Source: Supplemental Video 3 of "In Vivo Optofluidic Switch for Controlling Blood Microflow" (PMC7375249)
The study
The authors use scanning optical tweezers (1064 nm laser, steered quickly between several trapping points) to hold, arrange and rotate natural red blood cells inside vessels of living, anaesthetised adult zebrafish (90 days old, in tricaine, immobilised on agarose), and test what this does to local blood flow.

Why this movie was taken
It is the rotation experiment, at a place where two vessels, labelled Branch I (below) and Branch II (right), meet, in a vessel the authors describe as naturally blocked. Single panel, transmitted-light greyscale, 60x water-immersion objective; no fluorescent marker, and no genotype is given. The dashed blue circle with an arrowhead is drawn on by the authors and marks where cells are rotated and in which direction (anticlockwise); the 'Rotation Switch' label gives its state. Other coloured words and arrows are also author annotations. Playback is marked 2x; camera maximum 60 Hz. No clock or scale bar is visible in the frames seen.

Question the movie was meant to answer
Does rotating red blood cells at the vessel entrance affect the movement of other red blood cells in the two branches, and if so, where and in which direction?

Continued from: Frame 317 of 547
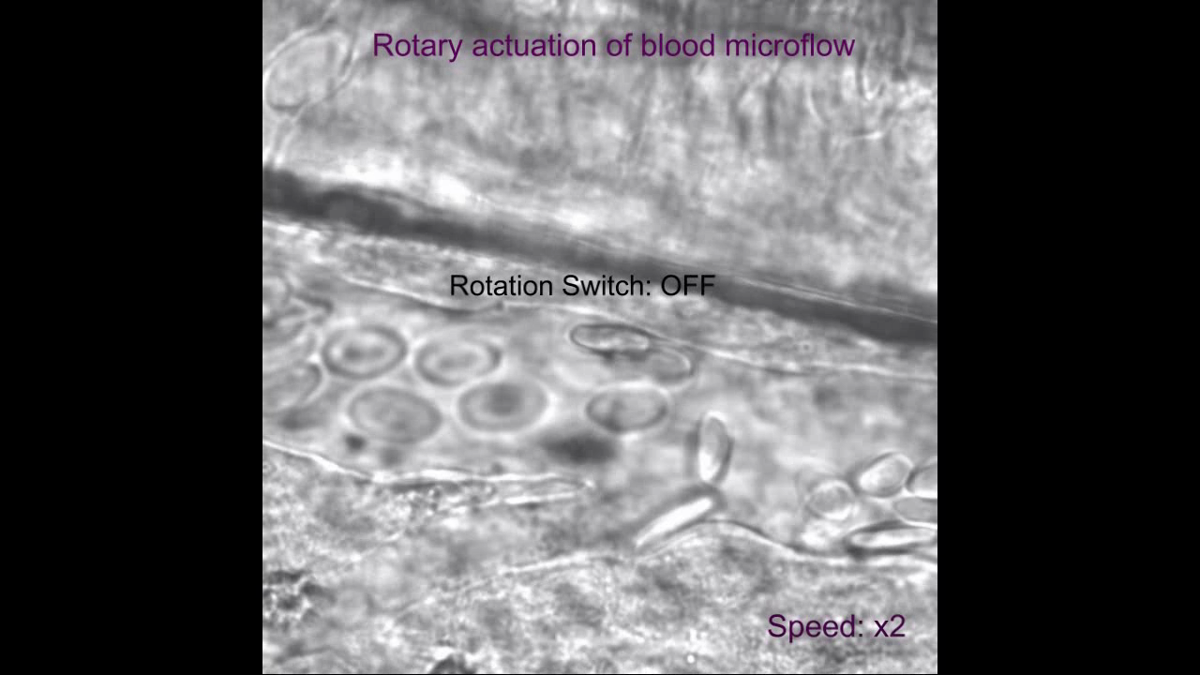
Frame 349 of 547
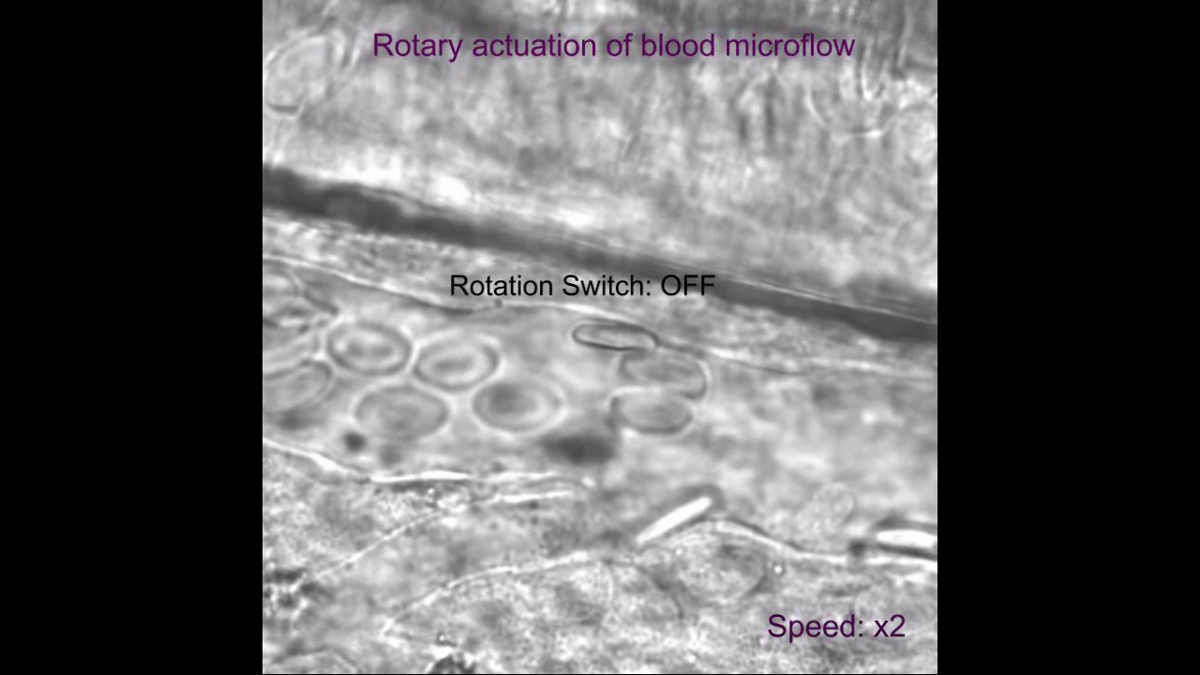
Residual flow is still carrying red cells into Branch II well after the drive stopped, but the Branch I train is running out. The upright cell first crosses mid-lumen at about a tenth of a cell length per frame, as fast as cells moved just before the switch-off, so it does not share the slowing of the train ahead. Then it lurches outward at more than twice that pace and leaves view.

The released cells step outward at the same instant, and the opposite lumen's foremost ovals shift a few hundredths of a cell length the same way, then all nearly stop. A brief pulse of throughflow with no rotor running points to a source elsewhere in the circulation, probably heart-driven, and means short surges seen during driving need not come from the laser. The edge-on cell by the lower wall advances far less, as expected for slower plasma or contact with the wall.

No new cell appears in Branch I or at its mouth, where only the stuck cell remains. Supply may have stalled without the rotor, but Branch I also paused while the switch was ON, so this is not yet a rotor effect. Empty plasma could still be moving.

The faint oval near Branch II's lower wall is visible again and stationary, so passing cells had probably hidden it.

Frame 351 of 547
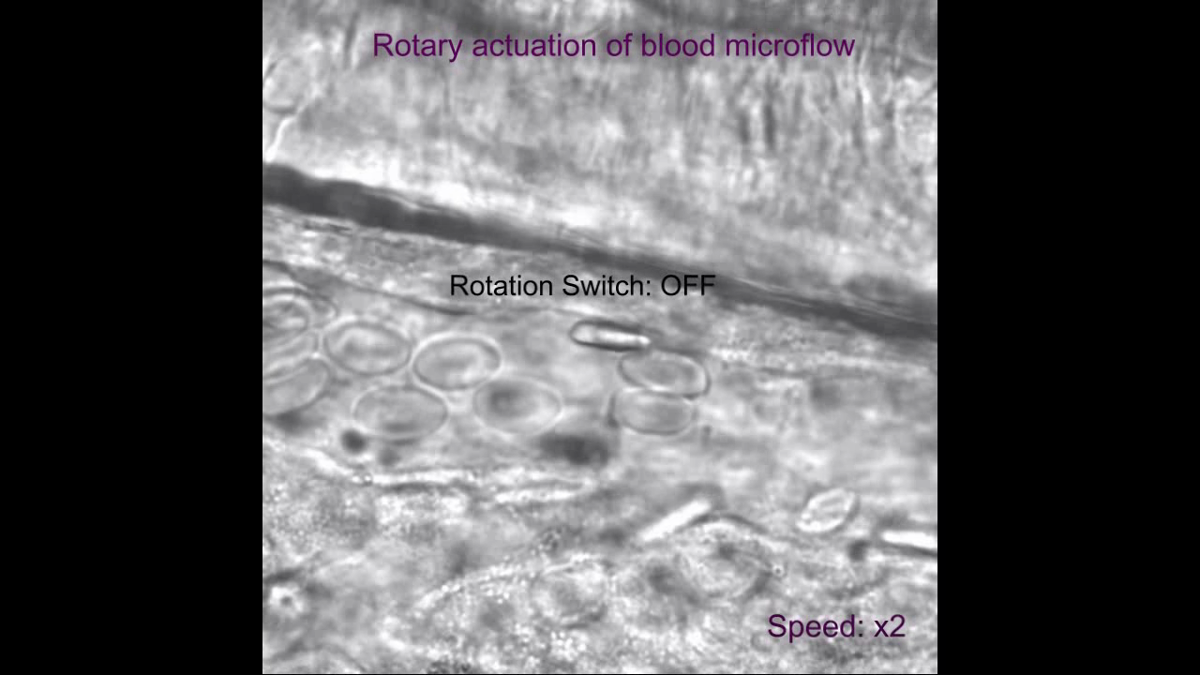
The red cells around the junction are almost stationary here. The change is mainly a focus shift to another depth, so it says little about flow. Across this shift the opposite lumen's ovals, the rod by the upper wall and the released pair below it keep their places. The cell against Branch II's lower wall is at most slightly farther along, too little to separate from refocusing.

The new depth does reveal where cells sit. The faint oval near Branch II's lower wall sharpens into a tilted red cell in the same spot, so it lies at a different depth from the lumen cells seen before. My suggestion that passing cells had hidden it is therefore weakened, as focus alone could explain it. It is probably in sluggish plasma or stuck to the wall, like the edge-on cell still at Branch I's mouth.

Neither depth shows a distinct cell in Branch I, consistent with a continuing supply lull, though its walls are now blurred.

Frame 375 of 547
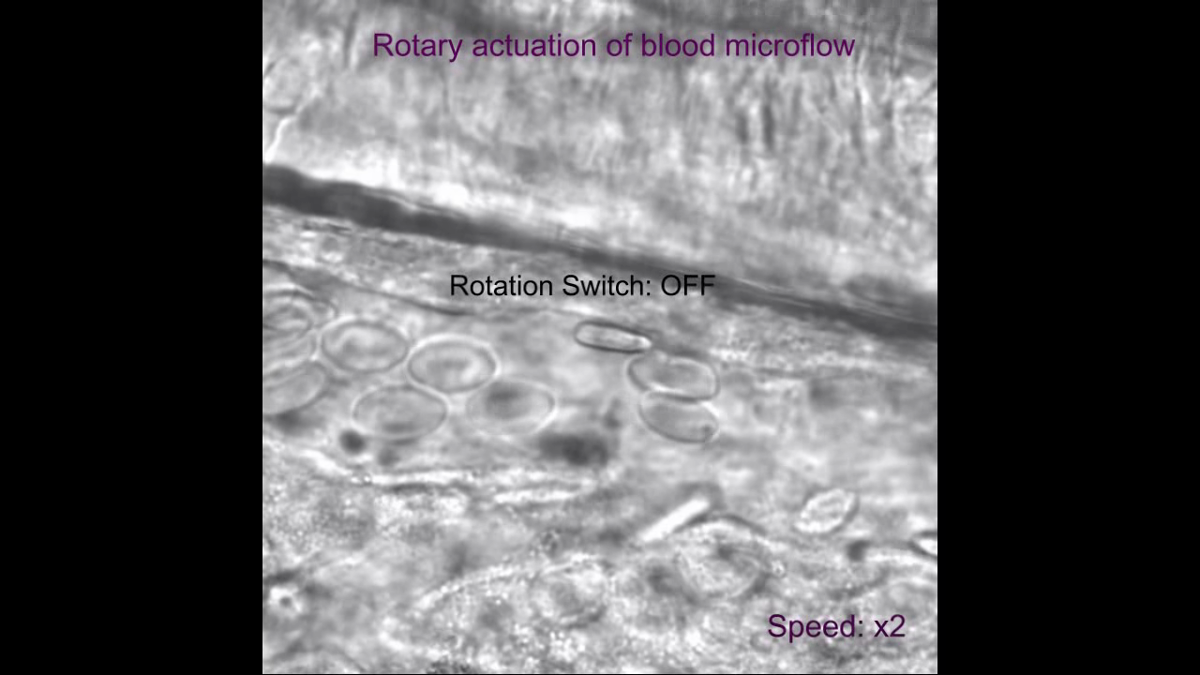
Weak plasma flow into Branch II persists without the rotor, even though no distinct red cell arrives from Branch I. The edge-on cell along Branch II's lower wall slides outward in small, fairly steady steps until it is almost out of view. The released pair also shifts that way: its lower cell, nearer mid-lumen, moves about a quarter of a cell length and tilts, while its upper partner moves less and the rod by the wall hardly moves. This fits shear, with plasma slower near the upper wall, although contact between the pair could add to the turning.

The opposite lumen's foremost ovals hold their places, so the small step toward Branch II seen earlier has not been repeated. With no push from behind, the pair is probably drawn along by plasma from Branch I. The cells at Branch I's mouth and Branch II's lower side stay fixed while others pass, so they are more likely stuck. This trickle, around a hundredth of a cell length per frame, is about a tenth or less of the transport during driving, which leaves room for a rotor contribution.

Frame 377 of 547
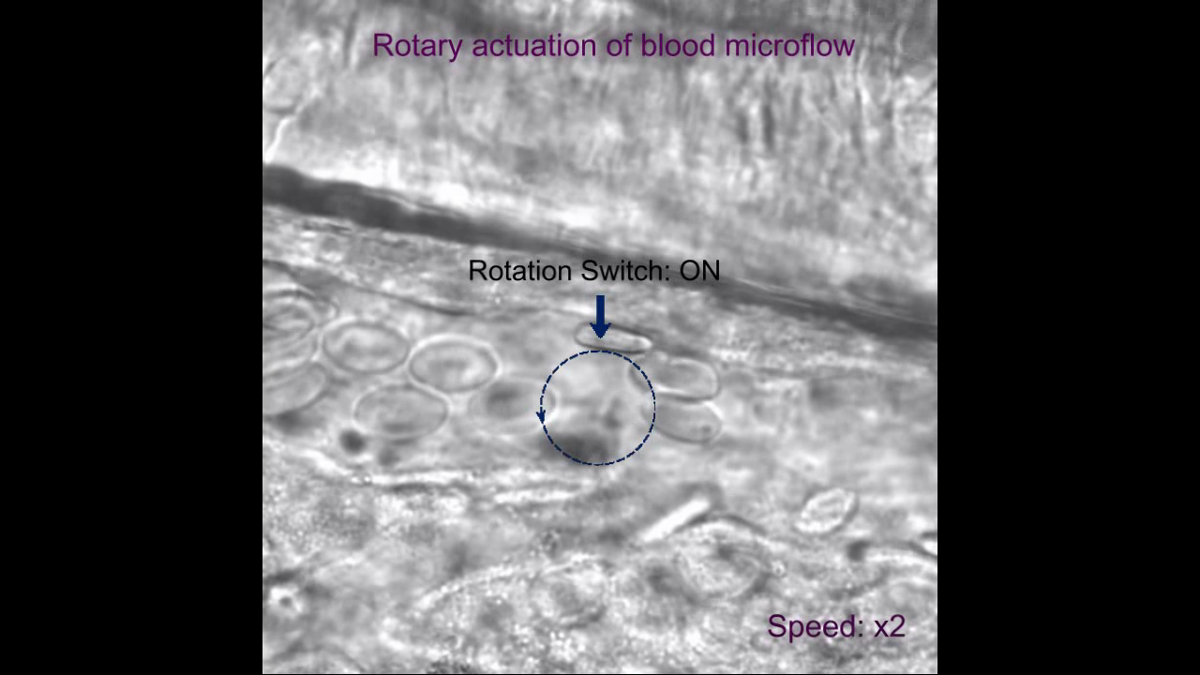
The rotor has been switched back on, but the red cells have not yet visibly responded, so this moment is effectively the resting state just before a second round of driving. The released pair stays largely face-on, overlapping the ring's Branch II side, and the opposite lumen's foremost oval still reaches its other rim. None has turned edge-on or started round the ring, and small changes in outline sharpness are probably focus. The ring holds no complete cell, only the fixed dark body, so the laser will probably have to capture these neighbours before it can stir much plasma, as in the first start-up.

Branch I still shows no distinct cell, and the cells at its mouth and by Branch II's lower wall remain in place. This gives a cleaner test than the opening: a trickle now precedes the drive, so renewed supply or faster transport soon after capture would support a rotor contribution, although Branch I's batchy delivery could mimic it.

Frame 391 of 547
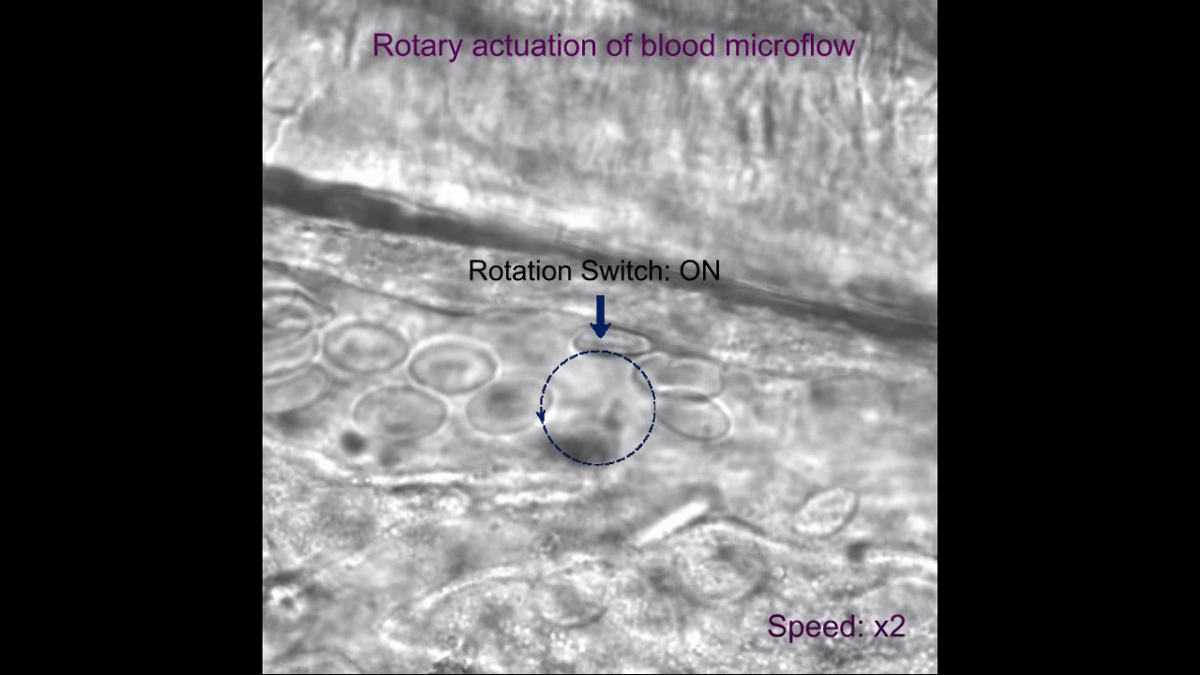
The rotor is still not engaged, and the weak outward trickle of plasma continues much as it did with the laser off. No red cell has turned edge-on or begun circling, and the ring encloses only the fixed dark body. The released pair, which the laser could have caught, instead edges about a tenth of a cell length farther into Branch II. Its lower member, nearer mid-lumen, moves slightly more than its upper partner, the same shear pattern as before.

The opposite lumen's ovals hold their places to within a sliver, including the one touching the ring's near rim; their slightly changed outlines are probably focus. Branch I delivers no distinct cell, and the cells at its mouth and by Branch II's lower wall stay stuck.

The traps probably have too little cell surface in reach to drag plasma, or the beam is not yet driving despite the label. Either way, this extends the baseline rather than testing the rotor.

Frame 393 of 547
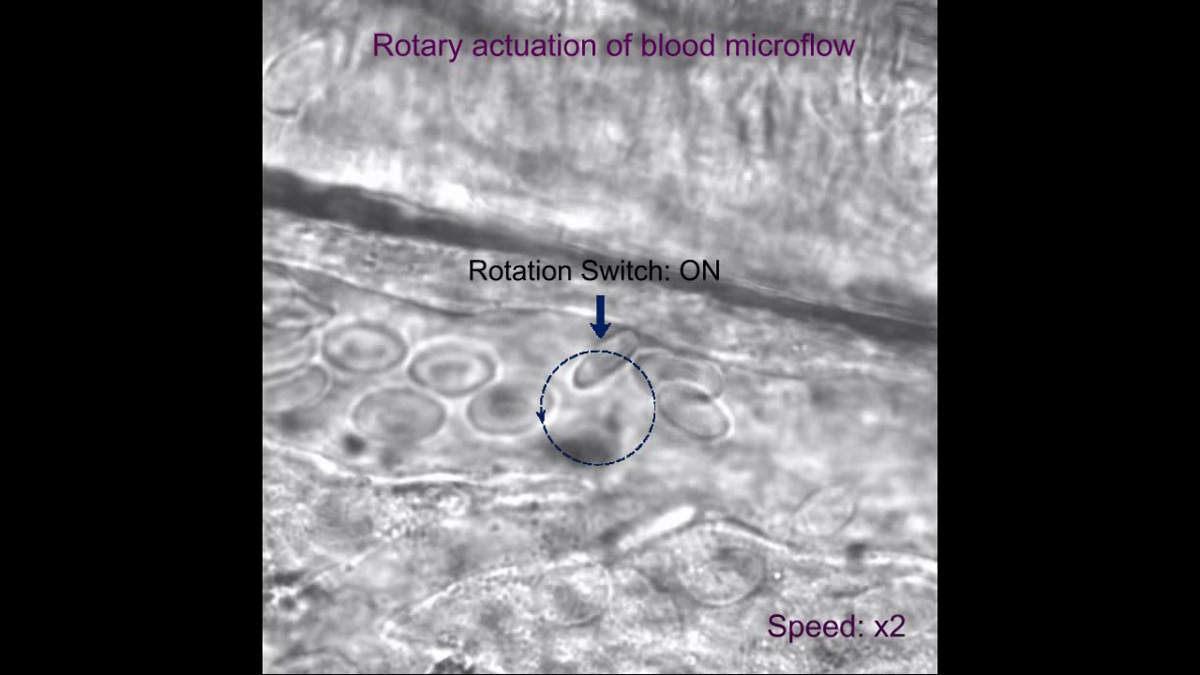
The laser now appears to be catching its first red cell of this second round, the rod-like one beside the upper wall. Its end facing the opposite lumen dips into the ring while its Branch II end stays near the wall, so the cell tilts anticlockwise. A trap pulling on that end would do this, and the turn is abrupt after a long rest, when flow had barely moved the cell. It was therefore probably resting in slow plasma rather than stuck, and I was wrong to expect the released pair or the opposite lumen's foremost oval to be caught first.

One tilted cell is not yet a rotor. The pair overlaps a little more, perhaps nudged by this cell, but the opposite lumen's ovals hold their places and Branch I still delivers no distinct cell. The edge-on cell at Branch I's mouth sits slightly closer to that branch, but a simultaneous focus shift, possibly with a cut, makes backflow or detachment uncertain.

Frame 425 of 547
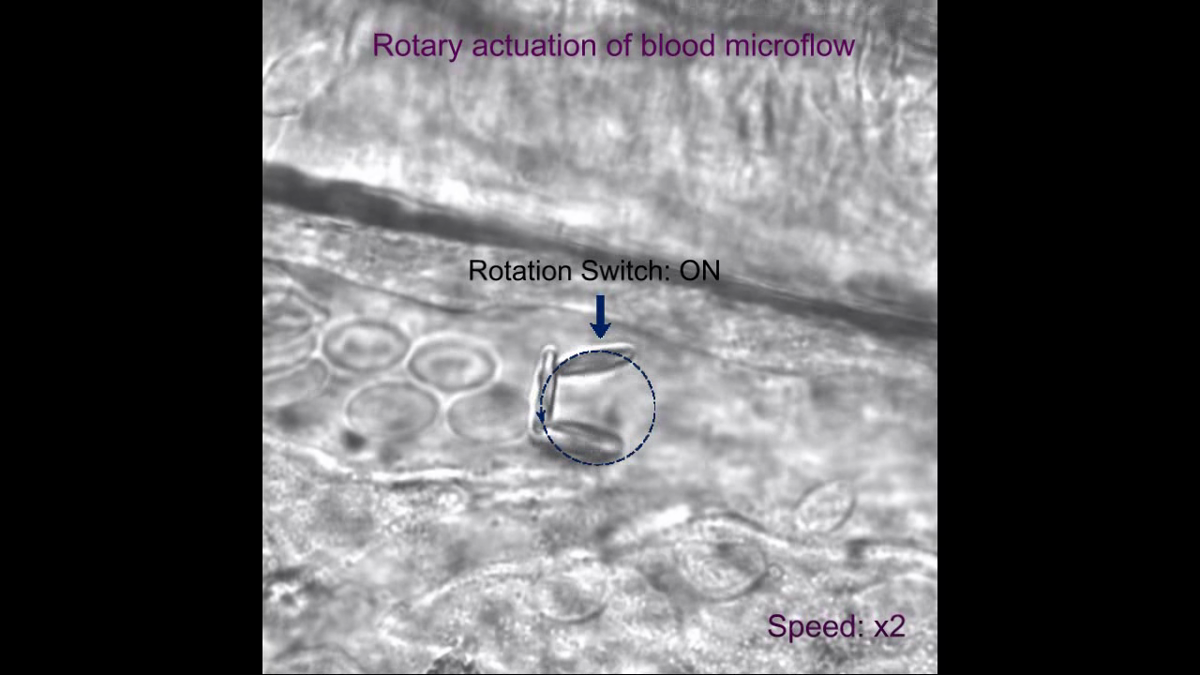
The laser has rebuilt the rotor from the cells nearest it. The rod-like cell swings anticlockwise off the upper wall until it stands upright inside the ring, then almost pauses there while the released pair is drawn in. The pair flips from face-on to edge-on and slides back along the upper wall, more than a cell length against the weak outward trickle. Trapping, perhaps helped by plasma dragged over the ring's top, must therefore overcome that flow locally. All three then step round together, ending along the top, the side facing the opposite lumen, and the bottom. The quick advance after the pause suggests that circulation only begins properly once they are loaded.

Outside the ring, the opposite lumen's foremost oval shifts away by roughly a quarter of a cell length, probably pushed by the arriving cells; its neighbours barely move. Branch I still delivers no distinct cell, and the Branch II lower-wall cell only sharpens with focus. Renewed transport has not yet appeared, so the rotor's wider effect remains untested.

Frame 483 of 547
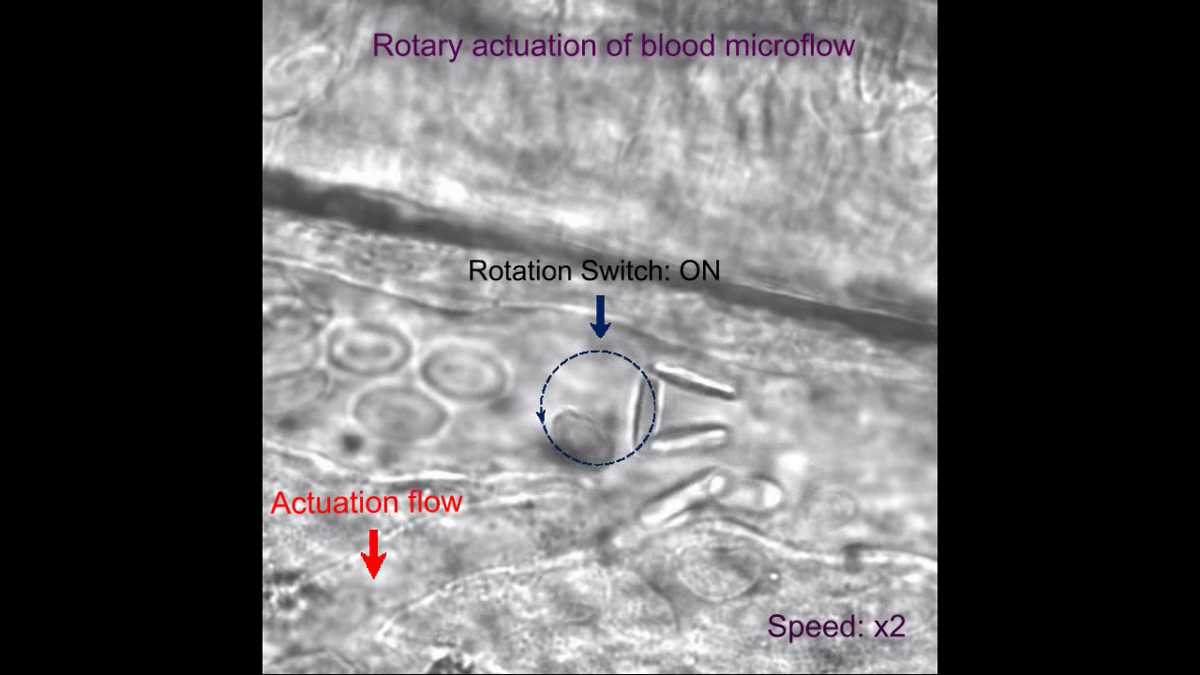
The second driving round is followed by restored supply from Branch I. The loaded rotor first steps anticlockwise, its cells stacking low and then sending one up the Branch II side and over the top. Only afterwards does a pale red cell come down Branch I and turn edge-on at its mouth, just as the ring spills one rod into Branch II, and more cells follow along the branch. After the long, nearly cell-free trickle, this order supports rotor drag boosting residual flow. The wait from a loaded ring to the first cell is longer than in the first round, however, so a coincident batch remains possible, and a focus shift may help reveal cells.

The rotor also draws in the opposite lumen's foremost oval, which slides over its lower rim, while the ovals behind stay almost still until the very end and then begin to advance. At that moment edge-on cells fan out from the ring's Branch II side, so traps that were already full probably lose their hold as throughflow picks up.

The edge-on cell at Branch I's mouth is no longer distinct in its old place. It may have been dislodged by flow or collision, in which case it was only weakly held, but passing cells or focus could hide it.

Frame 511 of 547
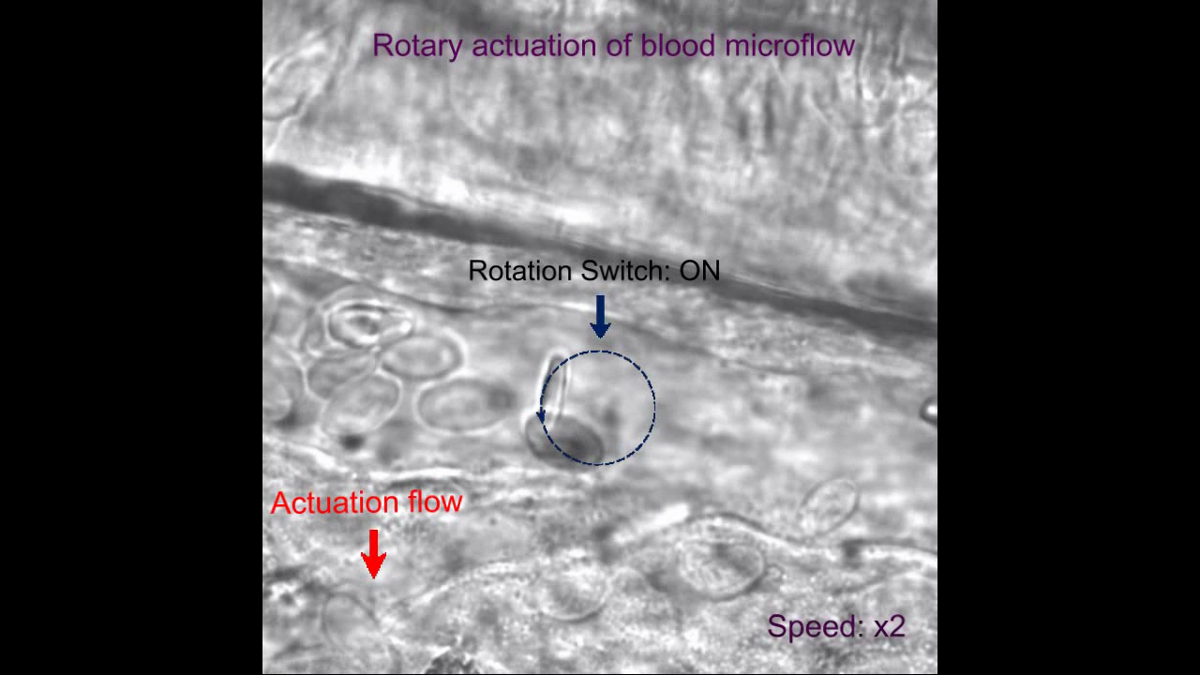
A surge carries most of the rotor's load into Branch II, and transport then fades although the switch still reads ON. The edge-on cells fanned at its rim run outward at about a quarter of a cell length per frame, then slow sharply. One rod along mid-lumen ends up barely creeping.

The opposite lumen moves in step. Its ovals advance by about half a cell length, the foremost is drawn face-on to the near rim and carried down it anticlockwise, and the rest then nearly halt. The last trapped rod pauses over the ring's top as this outflow dies away, goes a further quarter-turn when the outer cells have almost stopped, then stalls on the side facing the opposite lumen, probably blocked by the captured oval or no longer driven.

One rod still turning therefore does not sustain the flow, so drag may depend on how many cells are loaded. But inflow and outflow rising and falling together also fits a pulse of heart-driven throughflow, like the brief one seen with the rotor off, which may itself have swept the cells from their traps.

No cell follows through Branch I's mouth, though a faint oval has entered the branch's far end by the close. An edge-on cell is distinct again at the mouth, so it was probably hidden, not dislodged. The oval by Branch II's lower wall also reappears unmoved with refocusing.

